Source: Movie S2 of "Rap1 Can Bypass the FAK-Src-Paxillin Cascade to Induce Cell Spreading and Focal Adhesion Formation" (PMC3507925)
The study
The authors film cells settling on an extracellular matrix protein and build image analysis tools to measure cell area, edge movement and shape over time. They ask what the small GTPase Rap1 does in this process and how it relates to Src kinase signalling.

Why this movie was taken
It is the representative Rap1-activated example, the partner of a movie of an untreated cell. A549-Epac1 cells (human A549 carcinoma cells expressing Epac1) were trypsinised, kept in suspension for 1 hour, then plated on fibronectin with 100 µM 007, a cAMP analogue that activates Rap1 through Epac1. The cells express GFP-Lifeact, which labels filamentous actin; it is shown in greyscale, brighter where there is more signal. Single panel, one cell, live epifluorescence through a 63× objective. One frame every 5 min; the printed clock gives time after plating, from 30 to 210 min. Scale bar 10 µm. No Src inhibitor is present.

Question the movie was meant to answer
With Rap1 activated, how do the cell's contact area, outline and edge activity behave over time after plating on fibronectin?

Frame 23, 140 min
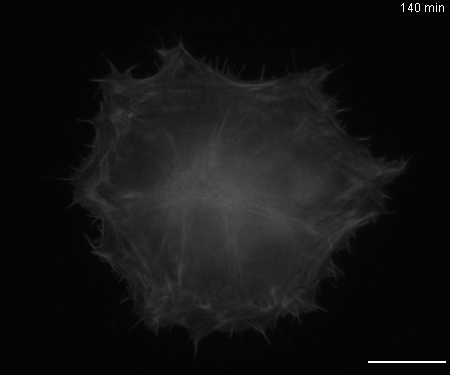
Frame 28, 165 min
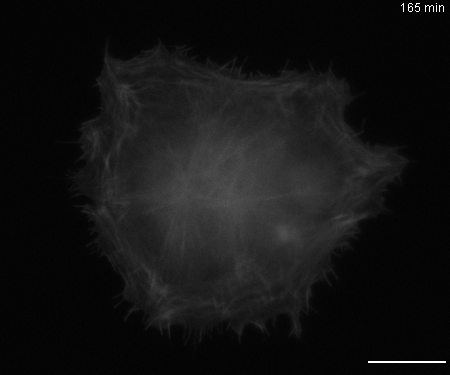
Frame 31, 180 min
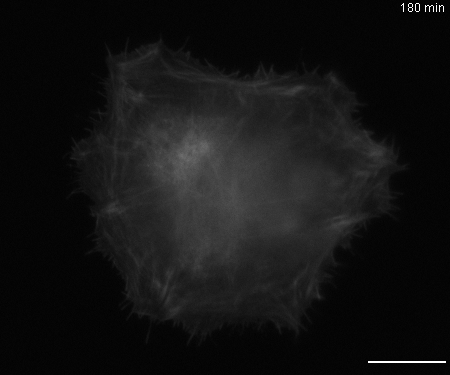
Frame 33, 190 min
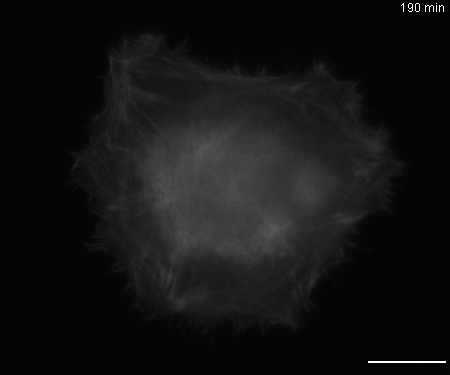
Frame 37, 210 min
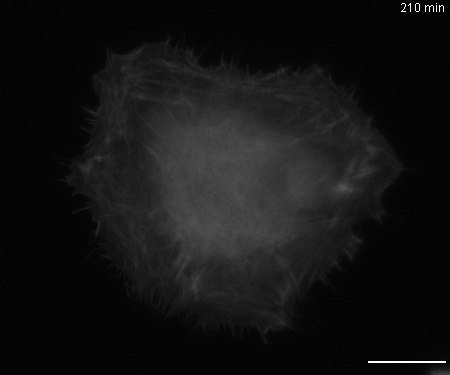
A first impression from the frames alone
The 180 min F-actin burst may be an expanding wave that travels along the boundary of the cell body. At 180 min the mottled burst is confined left of centre. At 185 min it is broader and dimmer, and speckled F-actin also appears along the lower and lower-right borders of the central region. At 190 min the brighter signal lies mainly along the left, lower and lower-right borders. By 200 min it is concentrated at the lower-left and lower-right. The notes treat these as separate bursts, but the sequence also fits one front that starts left of centre, expands and breaks up at the border of the thin lamella. In other cells, ventral actin waves and circular dorsal ruffles can both do this. The 5 min interval cannot link the patches, so the wave is an inference.

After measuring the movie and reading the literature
Actin patches flicker inside a spreading cell
Inside one Rap1-activated cell, mottled patches of actin filaments come and go every 5-10 minutes around the cell body, but nothing in the frames shows that they are a single wave spreading out from the 180-minute burst, and filming every 5 minutes is too slow to tell a stepping or broken wave from separate flashes.

Two limits come first. One frame per 5 min cannot tell a broken or fast wave from separate flashes. One actin label cannot identify what the actin sits on.

The patches themselves are real. In this one cell they occur in 14 of 29 frames scored and in all 7 from 180 to 210 min. At 180 min a mottled patch of about 88 um2, up to 67% brighter than neighbouring frames, stands left of and above the centre. Bright areas follow at lower right (185), left and lower right (190), bottom (195), lower left and lower right (200) and upper left (205 min). They far exceed drift and are not clipped. Focus softens at 190-195 min, which weakens the bottom patch.

A single front expanding from the 180 min burst is not supported. A lower-left patch is lit in the same 180 min frame. The lower-right focus was bright at 165-175 min, dark at 180 and bright again at 185-195. The main patch stays in place and is compact at 185 min, while complete synthetic rings at 0.5-1.6 um/min would give an obvious outer shoulder. An arc, a faint or broken front, or a faster wave would escape that check. My test of whether new patches adjoin old ones could not recognise synthetic waves, so its result is withdrawn.

The 180 min event belongs to a series: patches also appear at 90, 110, 125, 150, 160 and 170 min, most at upper left. Outside this movie, similar patches are seen by eye in one 007 cell of S7, so 1 of 5 opened movies. None was convincing in one untreated and one PP2-treated cell. That cannot support a treatment effect.

The nearest known behaviour is actin cycling through subsets of mitochondria: 3-5 min per site, a step every 3.7 min, usually without fixed direction. It fits the lifetime and the changing sites. The irregular 15-35 min returns and the quiet spell around 130-145 min fit less well. Ventral waves on fibronectin and dorsal ruffles remain possible. A whole-cell calcium-driven reset is unlikely, because patches are local and the rim dims smoothly.

The source paper analyses outlines. Its Fig 1A prints this cell at 180 min with the patch visible and uncommented; the remaining figures do not address it. The result is an unremarked, probably ordinary example of internal actin flicker, with its cause untested.

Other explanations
(1) One front expanding from the 180 min burst (reader's idea), about 10%. AGAINST: 2 border sites have independent activity. Lower left is lit in the 180 min frame; the lower-right focus is bright at 165-175 min (ROI 48, 51, 50), dark at 180 (35) and bright again at 185-195 (53, 56, 59), which meets the reader's refutation condition for that site. Centred on the burst, f32 has no outer shoulder, while complete synthetic rings at 0.5, 1.0 and 1.6 um/min at +45% give clear shoulders. NOT EXCLUDED: a partial arc, a broken or fainter front, or a faster wave; a ring average would dilute these. FOR: the left flank at 190 min adjoins the 180 min patch.
(2) Ventral adhesive F-actin waves, about 20%. FOR: fibronectin-dependent, 1-15 min lifetime, visible in widefield. At their mean 1.6 um/min a front moves 8 um per frame, so they cannot be followed here. AGAINST: patches lie mostly at the thick body.
(3) Dorsal ruffles or macropinocytic patches, about 12%. FOR: blurred bottom patch and small dark hole at 195 min. AGAINST: the 180 min patch is mottled, no bright ring.
(4) Calcium-mediated actin reset, under 5%: patches are local; rim intensity declines smoothly, 31.1 to 27.3 over f30-34, then 28.5, 28.1, 28.0.
(5) Focus, drift or bleaching alone, under 5%, though focus contributes at 190-195 min.

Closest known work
Nearest: PMC5056443 (Moore 2016, opened, passages). Lifeact-GFP actin cycles through mitochondrial subpopulations in HeLa, COS-7 and keratinocytes. Same: patches lasting about 3-5 min that move around the cell body, mostly without fixed direction. Differs: confocal at 30 s with a mitochondrial marker. Left as new here: only an apparent example in a spreading A549-Epac1 cell with 007, without proof of the organelle.
PMC11076292 (2024, opened, passages): interphase actin wave, FMNL1-dependent, 3.7 um/min in HeLa.
PMC3206032 (Case & Waterman 2011, opened, passages): ventral adhesive waves in U2OS on fibronectin, 1.6 um/min, 1-15 min.
Abstracts only: PMC5140269 (calcium-mediated actin reset), PMC4289068 and PMC5481797 (circular dorsal ruffles).
Searches for Rap1/Epac and A549 actin waves gave no direct match.

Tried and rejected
Contiguity (rotation) test: the real sequence gave 2.30 um against null 1.87, rank 0.83. On synthetic data it FAILS its positive control: expanding rings gave rank 0.49-1.00 and a stepping patch 0.64-0.98, no nearer than random sites at 0.73-0.98. It is withdrawn and counts neither for nor against a wave.
Radial profile: passes its control for complete rings at +45% only.
Polar kymograph: separate blocks, no clear diagonal, but 5 min sampling limits it.
Rim intensity for cortical loss: gradual decline.
20x detector: recovers the S2 patches after downsampling but fires on 19-28 frames per S7 cell from noise and shape change, so not used.

